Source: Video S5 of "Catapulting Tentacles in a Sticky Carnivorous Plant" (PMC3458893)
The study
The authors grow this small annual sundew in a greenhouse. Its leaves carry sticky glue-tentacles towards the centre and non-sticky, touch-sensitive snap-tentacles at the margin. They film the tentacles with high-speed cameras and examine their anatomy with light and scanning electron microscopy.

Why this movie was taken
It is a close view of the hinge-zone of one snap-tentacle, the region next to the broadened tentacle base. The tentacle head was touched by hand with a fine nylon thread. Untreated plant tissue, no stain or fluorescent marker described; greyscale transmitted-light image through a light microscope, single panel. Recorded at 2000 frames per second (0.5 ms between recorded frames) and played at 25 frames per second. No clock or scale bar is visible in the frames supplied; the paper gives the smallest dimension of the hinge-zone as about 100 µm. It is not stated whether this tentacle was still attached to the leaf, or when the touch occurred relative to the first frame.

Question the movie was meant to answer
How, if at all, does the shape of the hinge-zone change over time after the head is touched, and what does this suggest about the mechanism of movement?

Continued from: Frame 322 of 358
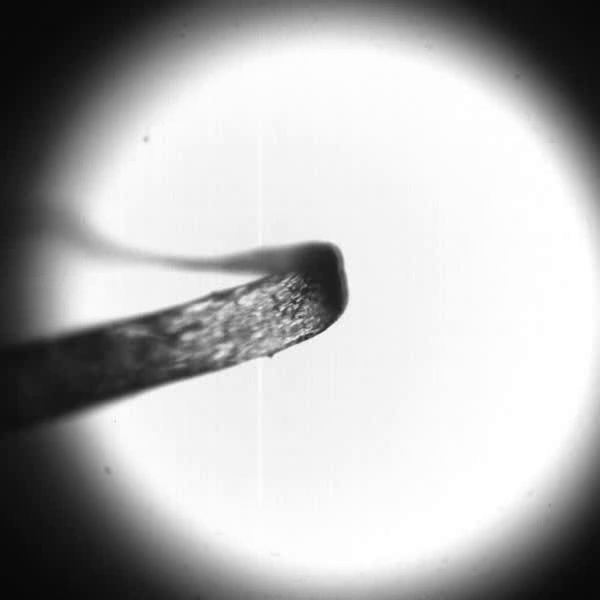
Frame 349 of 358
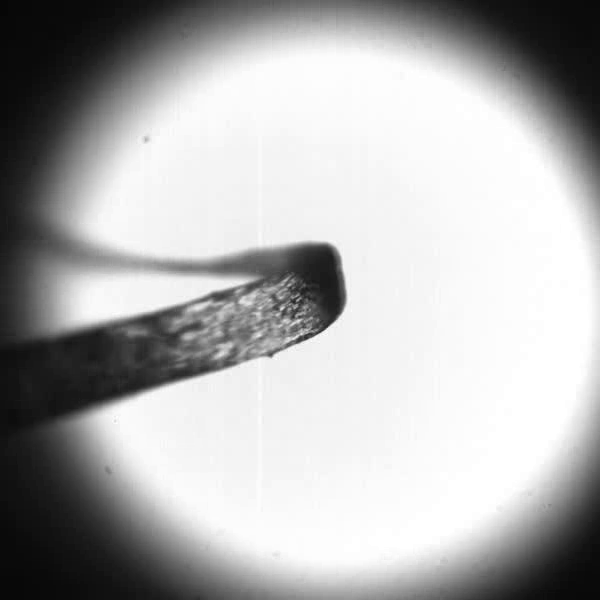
The hinge is still folding, though only slightly, bringing the head-side stalk closer to alignment with the base. Over about 13.5 ms, if each movie frame is one recorded frame, the folded-back arm darkens further, partly from a flicker in the last frame. Its distal stretch swings smoothly toward the base side, so the curve away from the base flattens. That makes a purely fixed natural curve less likely; changing perspective, or the slender stalk lagging behind the hinge and straightening, would explain it better.

The outer bend retreats barely, and the mid-stalk bumps have stopped closing up, at about a third nearer than at rest. Only the focused tissue right beside the fold still shortens slightly. The remaining length change is therefore small and close to the fold, and the long stalk amplifies it.

Visible bending has lasted roughly 165 ms without a snap, recoil or clear stop. Sustained shortening of the inner face, probably as its cells lose water, with stretching of the outer face, still fits well. Slow release of wall strain could contribute, and buckling of inner cells within the fold cannot be excluded.

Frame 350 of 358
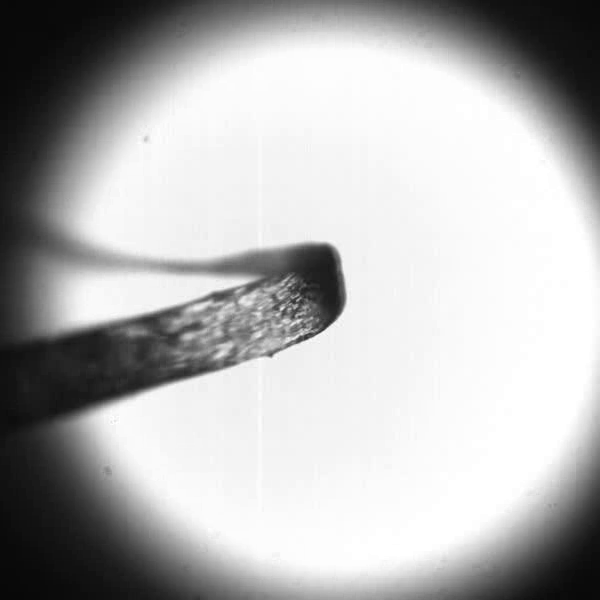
The hinge holds its tight fold through this single step, about 0.5 ms if each movie frame is one recorded frame. The outer edge of the bend, the folded-back arm with its distal sweep, the marginal bumps and the in-focus cell walls all keep their places, so the hinge cells show no measurable further shortening or stretching.

This does not mark the end of the stroke. The arm advanced so little over the preceding 13.5 ms that one step's share would be too small to see. The step does show no jump or springing back, so whatever length difference has built up between the two faces is being held at this moment. Inner cells that have probably lost water would hold it, and so would walls that have crumpled within the dark fold; half a millisecond cannot separate these from slow, continuing movement.

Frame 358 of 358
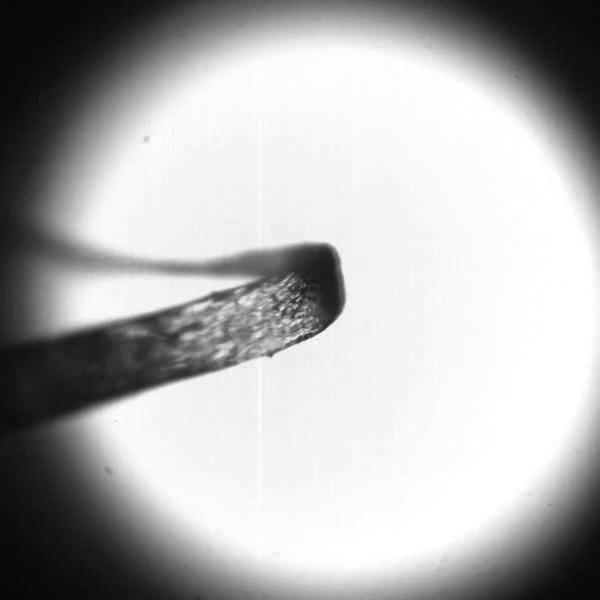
The hinge is still folding very slightly as the recording ends, or the slender stalk is still catching up with it. Over about 4 ms, if each movie frame is one recorded frame, the distal stretch of the folded-back arm keeps settling toward the base side, a little at a time in the same direction, so its outward curve flattens further. The outer bend scarcely moves, and the marginal bumps and in-focus cell walls hold. A tiny change at the hinge, amplified by the long stalk, would look like this; so would a flexible stalk straightening with its hinge nearly finished.

From first clear bending to the end, about 170 ms, the hinge curves progressively without a snap, recoil or clear stop. That is slow for this species, whose tentacles usually finish bending in about 75 ms [PMC9740574]. The bend began at the head end and reached back into tissue nearer the base, where the focused hinge cells now sit about a third closer together lengthwise and look crumpled. This argues against a single snap-buckling event of the whole hinge and suits rapid water loss from the inner face, with the outer stretching. The movie shows shape, not water: gradual wall-strain release could help, and the crumpled walls may mark cells buckling locally as they are compressed, although tilt accounts for part of the shortening.

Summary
The snap-tentacle hinge converts a touch at the head into a fold that would carry prey inward. Its long, narrow cells run along the stalk, and a difference in length between its two faces would bend it. At one recorded frame per movie frame, the clip lasts about 179 ms. The slender stalk may already creep in the first 5 ms, and bending is plain by about 10 ms. By 47 ms the hinge had turned the head-side stalk steeply along the line of view. It passed a right angle at roughly 70 to 80 ms, then folded the stalk back over the base. The probable head reappeared on the base side near 120 ms, and by about 150 ms the distal stalk showed as a continuous arm, still settling at the end.

The broad base held still, but the hinge tissue did not. It closed up lengthwise, first near the head end and then progressively nearer the base, until focused cells beside the fold sat about a third closer together. Rapid water loss from the inner face, with stretching of the outer face, is a likely driver, but stored wall strain may contribute. The movie shows neither the electrical signal nor the water.

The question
The hinge-zone goes from nearly straight to tightly folded, through a continuous series of shapes lasting about 170 ms. Frames 1, 95, 188, 276 and 358 show this sequence. Single-step comparisons (187–188, 276–277, 349–350) show no jump or recoil.

The movie answers the shape question clearly in outline, and the mechanism only partly. Gradual bending argues against one whole-hinge snap and suits fast water shifts between the faces. A theoretical time for water crossing this hinge is about 16 ms [PMC8150269], so water is fast enough. This does not exclude gradual elastic release or local buckling of compressed cells. The view lies nearly along the bending direction, so true curvature cannot be measured, and the touch is not timed.

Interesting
1. The focused hinge cells change as the hinge folds. The mid-stalk bumps close up by about 5% at frame 95, 15% at 144, 28% at 252 and 32% at the end, with no change in stalk width beside them, while the long wall lines become short and wavy. The closing-up is certain. Wrinkling of the inner face under compression is a likely cause, but tilt contributes an unknown share; confidence is moderate. Fast imaging at several focal depths, then electron microscopy of fired hinges, would test it.

2. The stalk swings sideways from its first bending (frames 10–95), and the arm later folds back beside the base rather than straight over it (188–358). An oblique fold line might aim the head; a tilted mount or the thread could also do this. I am confident of the offset, not its cause. Two-camera filming of attached tentacles would test it.

3. This stroke is slow. Snap-tentacles of this species usually finish in about 75 ms [PMC9740574], and another tentacle in the study (Video S4), filmed from the side while on its leaf, takes about the same, yet this one is still moving at about 170 ms. The outer bend's retreat falls to roughly a third of its earlier speed between frames 144–187 and 277–322, perhaps as a water-pressure difference relaxes. Projection could mimic the slowing; confidence is low. Side-view curvature measurements at different turgor, on attached and cut tentacles, would help.

